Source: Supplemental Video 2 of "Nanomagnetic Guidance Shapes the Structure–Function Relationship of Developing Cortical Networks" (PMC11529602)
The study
The authors let dissociated embryonic rat (E18) cortical neurons take up or bind amine-functionalized magnetic nanoparticles (afMNPs, about 100 nm), then place the cultures in engineered magnetic field gradients that pull on the particles with sub-piconewton to low-piconewton forces. They examine neurite growth and network electrical activity.

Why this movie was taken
It is one of two time-lapses of independent cultures, comparing the same neurons without and with the magnetic field. Neurons on PDL-coated glass-bottom dishes were exposed to afMNPs at 1 day in vitro for 24 h, then imaged at 2 days in vitro (37 ºC, 5% CO2). Single panel, grey-scale differential interference contrast, 400x total magnification; no fluorescent marker. No magnet at 0-120 min; magnetic field on at 121-301 min. The time is printed in the frames; 302 frames, so about 1 min apart. The last frame is labelled "+mag" with a downward arrow, presumably the force direction. Scale bar 20 µm.

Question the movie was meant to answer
Do the growth cones and cell bodies of particle-loaded neurons behave differently with the magnetic field on than before it, and if so, how?

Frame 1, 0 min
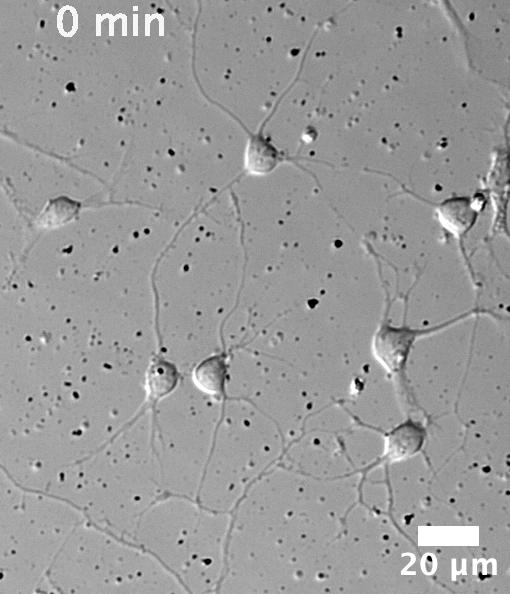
These are embryonic cortical neurons at two days in vitro, still wiring themselves together. Each rounded soma, about 10-12 µm across, supplies membrane and protein to neurites stiffened by microtubules. At neurite tips, growth cones push actin-rich filopodia and lamellipodia forward, while myosin pulls actin rearward. Adhesion to the polylysine-coated glass turns that pull into traction, so tips advance, pause or retract, and the resulting tension can also tug the soma along.

The experiment adds an outside force: particles bound to the membrane or taken up by endocytosis should pull on these structures once the field is on. This first frame has no magnet, so the next two hours give each cell's own baseline.

The neurons are well attached and polarizing, with several processes per soma and some much longer than the rest, probably future axons, although no marker confirms it. Some neurites already cross or touch neighbours; the central-right neuron sends up branched processes with a small, splayed tip, probably a growth cone. Dark specks strewn over the glass are probably particle clumps, since single 100 nm particles would be hard to resolve. One lower-left soma carries such a speck, but DIC cannot show whether it is inside. Motility cannot be judged from one frame.

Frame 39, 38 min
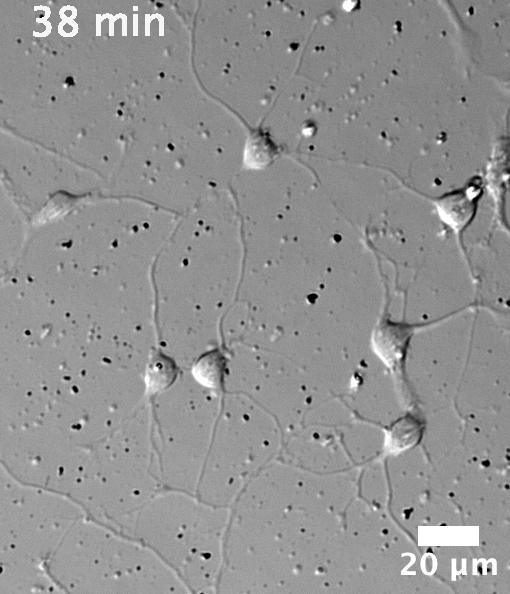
Without any magnet, the neurons are already remodelling: they make one contact, drop another, and send growth-cone-like swellings out along their neurites. The left neuron lengthens its inward-facing neurite and reaches the lower-left neuron's long process by about 5 min. That process loses its visible link to the upper central neuron only afterwards, by about 15-20 min; whether the new contact caused this is unclear.

The lower-left neuron then carries a swelling up its ascending neurite, from mid-shaft at about 22 min to the contact by about 30 min, and another down its descending process from about 24 to 36 min, where the tip extends. These look like the actin waves of hippocampal neurons, which move from soma to tip at 2-3 µm/min (PMC5741660), though DIC cannot show actin.

The upper central and right-hand neurons bridge the gap between their facing neurites, and the right neuron's side twig shortens and flickers rather than disappearing. The left soma becomes more spindle-shaped for now.

Somata stay within about 1 µm of their places among the specks, so the field-free baseline is mobile, selective neurites on anchored cell bodies.

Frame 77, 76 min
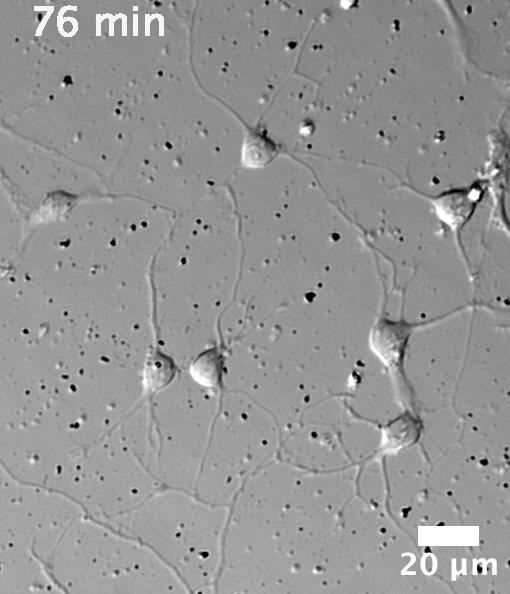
With no field, the upper central neuron and the central-right neuron strengthen the link between their facing neurites. A faint thread between them could be traced from the start of the recording and at 38 min spanned most of the roughly 20 µm gap. A continuous strand is visible by 44 min, and it thickens over the next half hour. This fits an actin-rich filopodial contact being stabilised, then perhaps invaded by microtubules and membrane, although DIC cannot show adhesion molecules or a synapse. Fine sprouts later emerge along it, so contact has not ended local actin protrusion.

Other neurites keep exploring: the upper central neuron branches its ascending process, the right neuron's side twig on its left-facing neurite comes and goes, and the two lower-left neurons show new or clearer fine processes near their somata. By 72-76 min the lower-left neuron also starts another swelling up its ascending neurite.

The left neuron's soma becomes rounder and its neurite thinner, so the earlier spindle shape was temporary rather than lasting alignment. Somata still keep their places among the specks, reinforcing the anchored-cell baseline.

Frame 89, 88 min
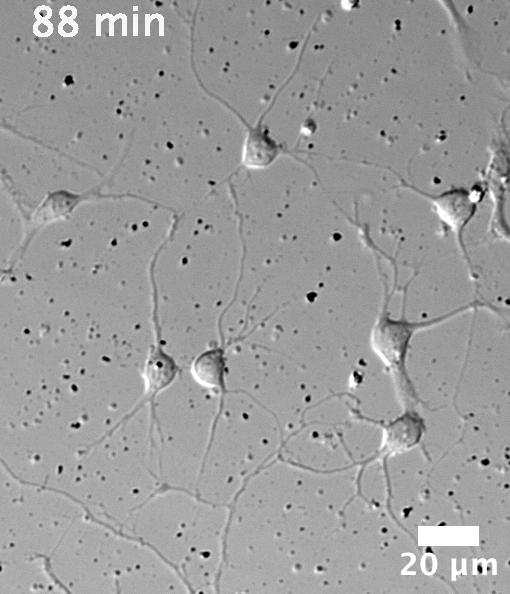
Still without a field, the neurons are revising their wiring, and even a strengthened contact can thin again. The strand joining the upper central and central-right neurons persists through 86 min, but by 88 min its middle is only a faint thread. The central-right neuron's side now ends in a thicker tip with fine protrusions, like a growth cone re-forming. Adhesion or cytoskeletal support has probably weakened under tension, so the microtubule invasion proposed earlier was incomplete or reversible.

Meanwhile, the lower-left neuron brings its second swelling to the far end of its ascending neurite: it left mid-shaft at about 76 min and thickens the contact with the left neuron's neurite by about 88 min, a speed near 2 µm/min. This resembles an actin wave delivering membrane and cytoskeleton to a tip. The upper central neuron loses the side fork on its ascending process, while that process looks sturdier.

Several fine processes change together in the last two minutes, so a focal shift or recording gap may exaggerate the abruptness. Somata stay put, so rapid thinning, travelling swellings and new protrusions all belong to the field-free baseline.

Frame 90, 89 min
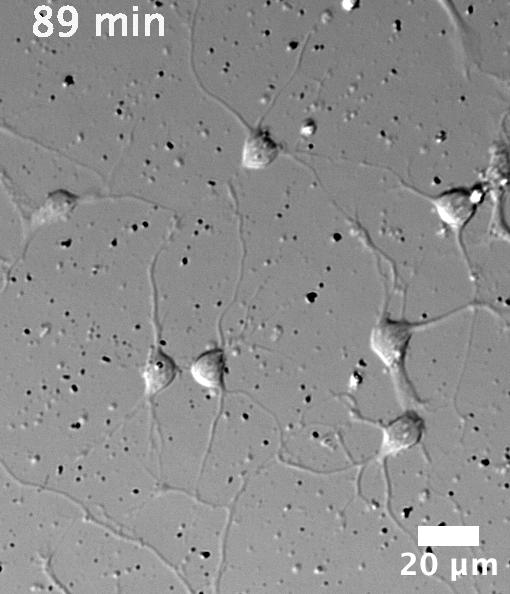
The central-right neuron probably withdraws some of its finest protrusions within this minute, still without a field. The upright filopodium at its re-forming tip is shorter and fainter, and small twigs on its neighbouring branches have disappeared, while the thicker shafts beneath them hold. Filopodia can collapse by a few micrometres in a minute when actin assembly falls behind rearward flow, whereas microtubule-supported shafts are slower to change.

Its thin strand to the upper central neuron can still be traced, and looks slightly more continuous across the middle, so this contact has thinned without being lost.

Elsewhere, the lower-left neuron's thickened far end and many thin processes fade together in unrelated cells. Coordinated retraction is unlikely without a shared stimulus, so a focal shift probably explains most of this, and I would not count these neurites as lost. Somata remain anchored.

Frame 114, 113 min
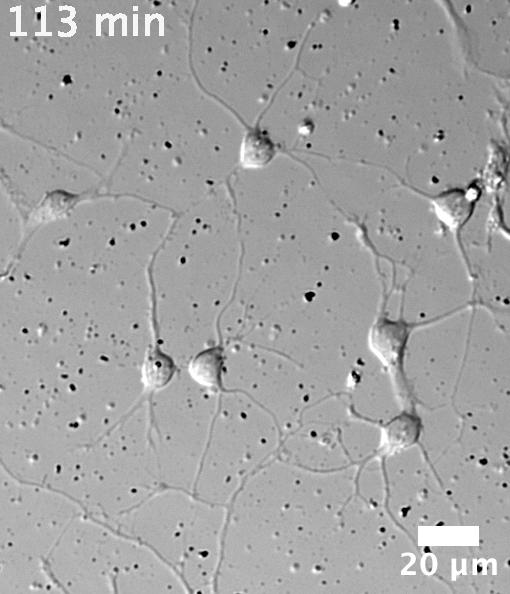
Still without a field, the neurons keep sending swellings outward and extending or pruning tips around anchored somata. The lower-right neuron flares the base of its outer descending process at about 102-108 min, then extends it by roughly 10 µm to a slender tip by 113 min. The lower-left neuron carries a third swelling up its ascending neurite from about 98 min. Both fit actin waves that bring membrane and cytoskeleton to the tip, after which microtubules may fill in behind.

The more central of the two lower-left neurons builds up a curved side process that was only a short stub before. Its partner's downward process still ends in a short fork.

The central-right neuron's growth cone rounds into a blunt tip around 101 min, then fans out filopodia by 109 min and trims some by 113 min. It barely advances, consistent with an actin cycle poorly coupled to net traction, while its thin strand to the upper central neuron persists.

The lower-left neuron's far end and other faded neurites are clear again, supporting the focal-shift explanation, though sharper focus may also exaggerate some apparent growth.

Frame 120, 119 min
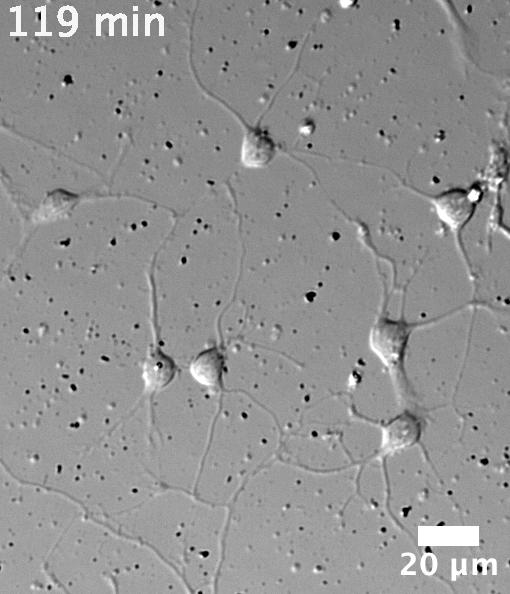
Still without a field, the central-right neuron keeps testing its surroundings from two neighbouring tips. Its main growth cone fans out several filopodia between about 114 and 118 min, then trims most of them to a compact, rounded tip by 119 min. The shaft behind neither advances nor retreats clearly, supporting the earlier idea that actin turns over here without much net traction. Its thin strand to the upper central neuron varies in visibility but can still be traced.

The neighbouring branch extends its fine process by several micrometres, sprouting small twigs around 116 min and then settling into a straighter, slender probe. This is probably filopodial actin growth, too recent to call a stable neurite.

Thin processes of the left and lower-left neurons fade together again, more likely from focus than retraction. Somata remain anchored, so just before the field arrives, the baseline is still rapid, reversible probing by tips, with cell bodies holding their places.

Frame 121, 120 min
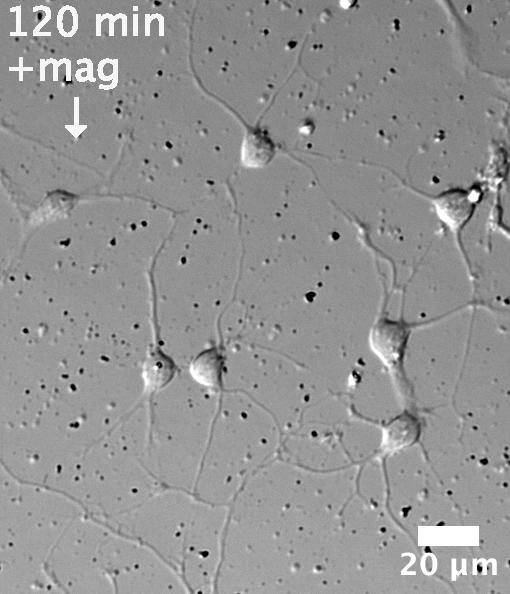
The neurons show no immediate mechanical response as the field label appears. Somata and main neurite shafts hold their places among the specks on the glass, with no shared shift along the arrow, presumably the pull direction. The recording notes give 121 min as the start, so the field may have acted for under a minute or not at all.

Even under full force, an instant jump would be unlikely. Sub- to low-piconewton pulls per particle are small beside the nanonewton-scale traction that growth cones can reach in other work, and adhesions and microtubules would resist them. A response would more probably build over minutes, through summed load or altered actin and adhesion dynamics.

The only changes are at fine processes: the upper central neuron's side twig is easier to trace, and the lower-left neuron's small descending fork looks simpler. Both match the field-free flicker, so this frame serves as the reference for any later drift.

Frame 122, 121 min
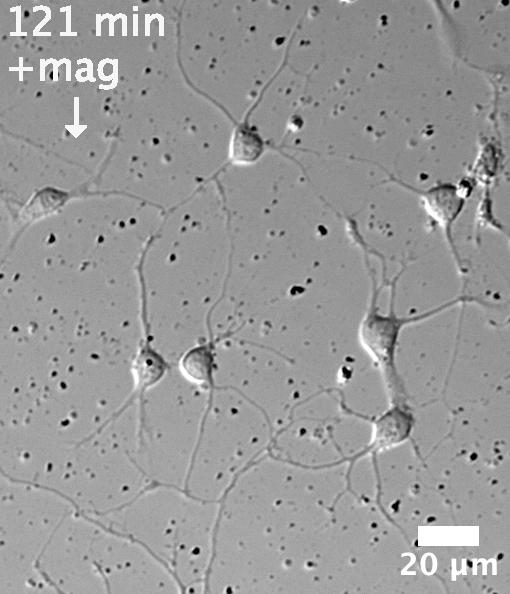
The neurons remodel their fine processes more than the baseline would predict for one minute, but without a shared pull along the arrow. Somata and glass-bound specks shift and turn very slightly together, so the dish or view moved, and somata remain anchored to within about half a micrometre. A recording pause while the magnet was placed, plus the evident refocus, could explain the abruptness.

The lower-right neuron's long outer descending process, intact a minute ago, is a short stub, a loss of roughly 10 µm against the arrow. The granular cell beside the right neuron, already thinning before the field, has drawn into an upper and a lower piece. The central-right neuron's main growth cone becomes a more compact swelling, and its neighbouring branch loses most of its slender probe, ending in short, spreading twigs. The upper central neuron's link toward the left and lower-left neurites, only faint before, is now distinct, by reinforcement or sharper focus. The right neuron's left-facing neurite shows its small fork again.

These changes point in different directions, so they do not establish a magnetic effect. Because of the shift, this frame is a better reference for later drift than 120 min.

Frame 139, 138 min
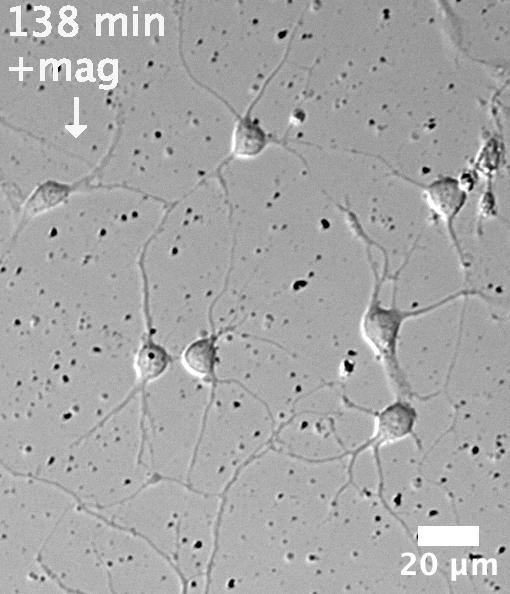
In the first 17 minutes with the field on, the neurons keep probing in several directions, and their somata stay anchored once the shared movement of cells and specks is discounted. The lower-left neuron sends growth both ways: a swelling finishes travelling up its ascending neurite, against the arrow, reaching the contact by about 128 min, while its downward process extends by a few micrometres and splits, along the arrow. The same neuron made waves like these before the field.

The central-right neuron's main growth cone slims, but its body hardly advances; splayed filopodia reach several micrometres beyond it by 138 min. Its neighbouring branch straightens, forks, crosses twigs, then regrows a slender probe toward the right neuron, against the arrow. Local actin assembly and adhesion probably still govern advance more than the magnetic load.

The left neuron's ascending process also lengthens, and the right neuron keeps the small fork on its left-facing neurite throughout, so growth shows no common bias.

The rates resemble the field-free baseline. A modest effect on cytoskeletal dynamics remains possible, but the field produces no visible bulk drag so far.

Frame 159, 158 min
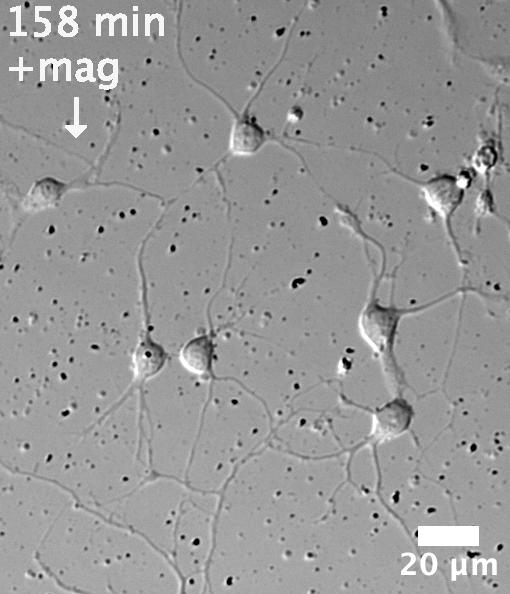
After 37 minutes of field, the neurons still remodel their tips rather than being dragged: no shared displacement follows the arrow. The central-right neuron moves a small swelling up its shaft from about 143 min, and its main growth cone spreads into a broader tip with filopodia from about 152 min, soon after the swelling arrives. This again looks like an actin wave feeding a tip, here against the arrow. Its strand to the upper central neuron holds and looks more continuous, arguing against the field pulling this contact apart.

The dark clump on or in the lower-left soma starts to creep along the arrow, by a little over half a micrometre since about 150 min. That is within its earlier wandering, so it could be ordinary intracellular or cortical movement. The same neuron's forked downward process now appears to reach the neurite junction below.

The granular cell beside the right neuron rounds its upper piece into a ring-like body, probably dying, although its thinning began before the field.

The left neuron's soma rounds up, as it did without the field. Mixed directions and reversible shape changes still resemble the baseline, though subtler effects on actin cannot be excluded.

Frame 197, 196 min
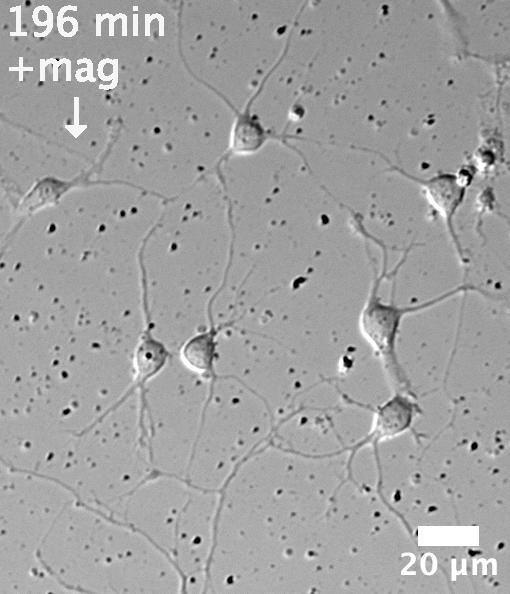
The lower-left neuron pulls back and regrows in both directions while its soma holds. Its ascending neurite loses the far contact by about 165 min, as a swelling with splayed filopodia climbs behind it; the swelling travels about 22 µm at roughly 1.4 µm/min, against the arrow, and restores contact by about 180 min. In hippocampal neurons a tip likewise retracts toward an incoming actin wave and merges with it (PMC5741660). Its descending process collapses to a mid-length fork by 177 min, then a second swelling regrows it along the arrow.

The dark clump on that soma moves about 2 µm along the arrow, peaking at 183-184 min and then starting back. The lower soma edge bulges only about 0.5 µm, so the clump moved mostly relative to the cell outline. Magnetic pull, cortical flow or transport could each do this.

The central-right neuron's cone narrows, a small swelling runs ahead along its strand, and by 196 min the cone settles as a compact knob about 5 µm back. A lateral twig from its shaft, visible by about 163 min, meets or crosses the neighbouring branch. This retreat points both along the arrow and toward the soma, so ordinary retraction explains it. The other somata show no common magnetic displacement.

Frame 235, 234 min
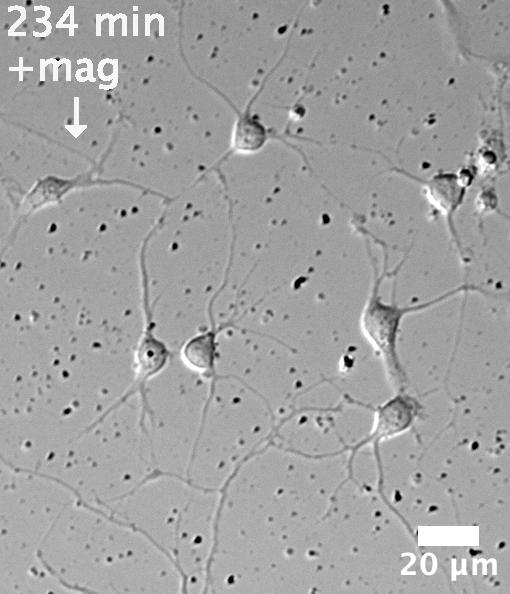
The lower-left neuron repeats its cycle of retreat and regrowth. Its ascending neurite is off the far contact from about 195 min, then two swellings climb it in succession, at about 208-226 and 228-238 min, and it is rejoining the contact by 234 min, against the arrow. Its descending process, regrown by about 205 min, shortens again to a mid-length fork. The clump on its soma drifts back most of the way against the arrow, so its earlier excursion was reversible.

The fine bridge between the upper central and right-hand neurons weakens after about 215 min, until no middle segment is visible across roughly 10 µm at 234 min. A residual thread below DIC contrast is possible. The bridge runs mostly across the arrow and both stumps stay in line, so this does not look like magnetic tearing. The right neuron thickens an upright twig at the base of its long-standing curved filopodium.

The central-right neuron's cone stays a compact knob, its strand intact, while the inner shaft behind it begins to thin. The lower-right neuron makes its lateral process continuous.

Somata remain anchored: retreat, contact loss and local growth again resemble the field-free baseline.

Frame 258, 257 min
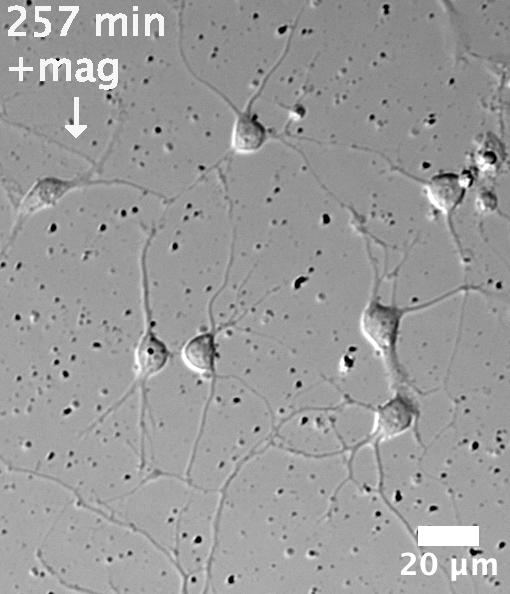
The lower-left neuron trades growth between its two sides. From about 240 to 257 min a swelling carries its descending process down to the neurite junction, along the arrow. At nearly the same time its ascending neurite pulls back about 10 µm from the contact, from around 248 min, and ends in a splayed fork as another swelling climbs toward it. The pairing fits a downward pull, but the same neurite made such swellings without the field, and tip retreat before an incoming actin wave is known from hippocampal neurons. The lower-right neuron likewise thickens its outer descending stub and extends it by about 4 µm.

The upper central and right-hand neurons restore a visible bridge between their neurites. Its middle is traceable by 238-242 min, faint at 246 min and continuous again by 253-257 min. Such rapid return suggests a thread survived below DIC contrast, although fast filopodial reconnection remains possible.

The central-right neuron's strand to the upper central neuron thickens near its growth cone, which now tapers into it. Its inner shaft has thinned further, while the outer process leading to the same cone looks sturdier. Somata stay anchored, so no common magnetic displacement emerges.

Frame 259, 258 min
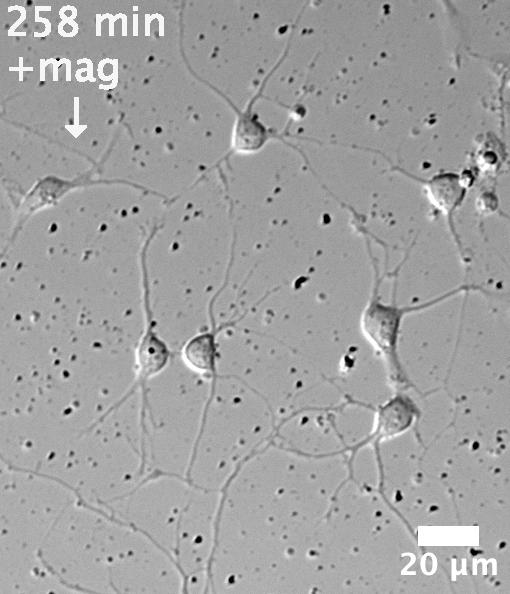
The neurons show no burst of directed movement after 137 minutes of field. Over this minute they rework only their finest processes, while somata and main shafts keep their places among the specks.

The upper central neuron's side twig, partial a minute ago, now runs continuously from its ascending process to the small round body beside it. The left neuron's ascending process ends in a clearer fork with one drooping twig. Quick filopodial assembly could produce both, but sharper local focus could also reveal existing twigs.

The upper central neuron's thin links to the right, central-right and left-hand neurites all become fainter along their middles, and the right-hand bridge shows a small break. These strands run in different directions, so a slight focal change is likelier than shared rupture under the field, and I would not count them as lost. The lower-left neuron's shortened ascending neurite keeps its small forked tip, so its retreat toward the soma has not visibly continued.

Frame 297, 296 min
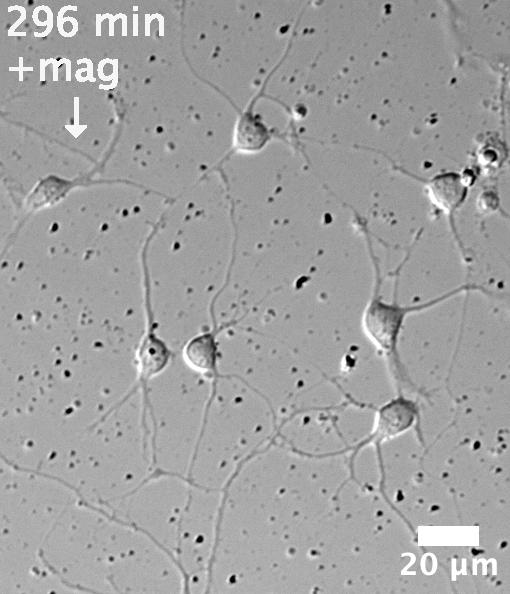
The lower-left neuron regrows its ascending neurite against the arrow, rejoins the left neuron's neurite, then lets go again. A swelling climbs from the 258 min fork and makes contact by about 266-270 min; the contact holds until about 286 min. By 290-292 min the tip has withdrawn roughly 10 µm to a new splayed fork, and at 296 min another swelling is pushing it back out, with a gap still open. This repeats the earlier cycles, and the recovery with the field on weakens my 257 min suggestion that shortening fitted a downward pull.

Below its soma, the same neuron shifts support between two descending branches: one fades at its end while its partner, carrying a swelling from about 270 min, lengthens along the arrow to the neurite junction.

The central-right neuron completes a similar exchange: the inner shaft that supported its cone is now faint, and the outer process carries most of the link. The cone stays compact, while the neighbouring branch builds a club-like tip by 296 min, against the arrow.

The upper central neuron's side twig thickens. Somata keep their places among the specks, so after nearly three hours of field, local remodelling shows no common magnetic drag.

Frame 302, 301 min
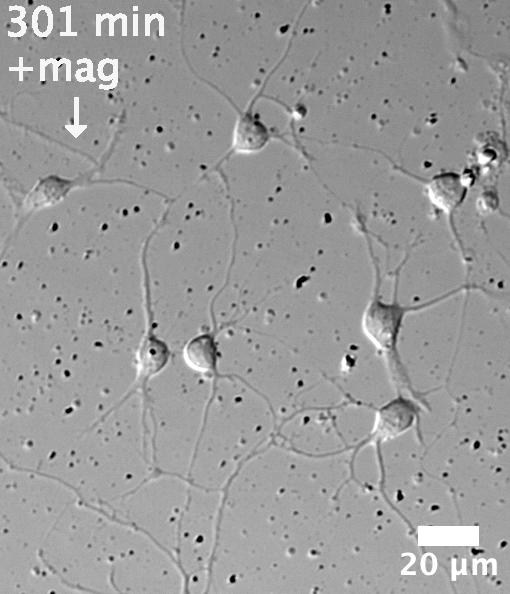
The neurons are still sending out swellings as the recording ends, three hours into the field. The upper central neuron builds a thick, split swelling at the base of its lower neurite around 296 min, and it advances roughly 10 µm along that neurite, partly along the arrow, by 300-301 min. The lower-left neuron's ascending tip meanwhile climbs against the arrow until it almost closes its gap by 301 min. Both look like actin waves, although no actin marker confirms it.

The central-right neuron's neighbouring branch breaks up its club-like tip within a minute or two, then trades fine filopodia, fanning them widest at about 300 min and keeping a slender fork at 301 min. Its actin was probably redistributed into short-lived bundles, so the thickening at 296 min was not stable growth. Its strand to the upper central neuron is continuous again from 299 min, so it probably survived below DIC contrast.

Somata and main shafts keep their places among the specks. This culture shows no bulk magnetic drag and no clear break from its field-free behaviour. Subtler changes in growth-cone speed cannot be excluded, and with a single culture, time in the field cannot be separated from maturation.

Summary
These two-day-old cortical neurons wire together by pushing filopodia from their tips, making and dropping contacts, and sending growth-cone-like swellings from the soma side out along neurites, probably actin waves. Somata and main shafts hold their places. Before the field, the left neuron met the lower-left neuron's neurite by about 5 min, and a faint upper central to central-right thread became a continuous strand by 44 min. Swellings climbed the lower-left neuron's ascending neurite at about 22, 76 and 100 min, with another reaching the contact near 128 min.

With the field on, the same behaviour continued. Further swellings climbed that neurite at about 163, 211, 229, 253 and 289 min; its tip let go and regrew around them. Its descending processes shortened and regrew too. The central-right cone fanned at 152-158 min, then became a stalled knob by 196 min, and its support passed from an inner shaft to an outer process by 296 min.

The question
The movie answers partly: it argues against a large, immediate mechanical effect but cannot exclude a subtle one. Over the field period the seven somata moved between 0.4 µm against and 0.3 µm along the arrow relative to the specks, averaging near zero, and their ten-minute wandering did not increase, except in the lower-left neuron, whose particle clump moved. Its swellings passed about as often with the field (five in three hours) as before (three or four in two), at roughly 1.5-2.5 µm/min, close to the 2-3 µm/min of hippocampal actin waves (PMC5741660, PMC4805541). Tips gained and lost ground both along and against the arrow. In the companion culture, by contrast, a growth cone bent toward its own arrow after about an hour of field, so a response may depend on the cell, its load and its contacts. Focus changes, the shift at 121 min, maturation and the lack of a parallel field-free culture limit the comparison.

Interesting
1. The lower-left neuron's tip retracts as a swelling approaches, then regrows, again and again. This matches actin waves in other neurons and explains many apparent contact losses. Fairly sure of the pattern, less of the molecule. Test with LifeAct and myosin II inhibition, with and without field.

2. The dark clump on or in the lower-left soma moved about 2 µm along the arrow, peaking at 184 min, then back, beyond its field-free range, while the soma edge moved about 0.5 µm. It peaked near times when swellings left for the descending processes (about 180, 242 and 271 min), so cytoplasmic flow may carry it; magnetic pull is possible. Unsure. Test by switching the field off and reversing it.

3. The granular cell beside the right neuron breaks up: thinning before the field, in two pieces by 121 min, a ring-like body by 158 min. This could be apoptosis, and it began without the magnet. Moderately sure of breakdown, unsure of cause. Test with a caspase reporter and particle-free cultures.

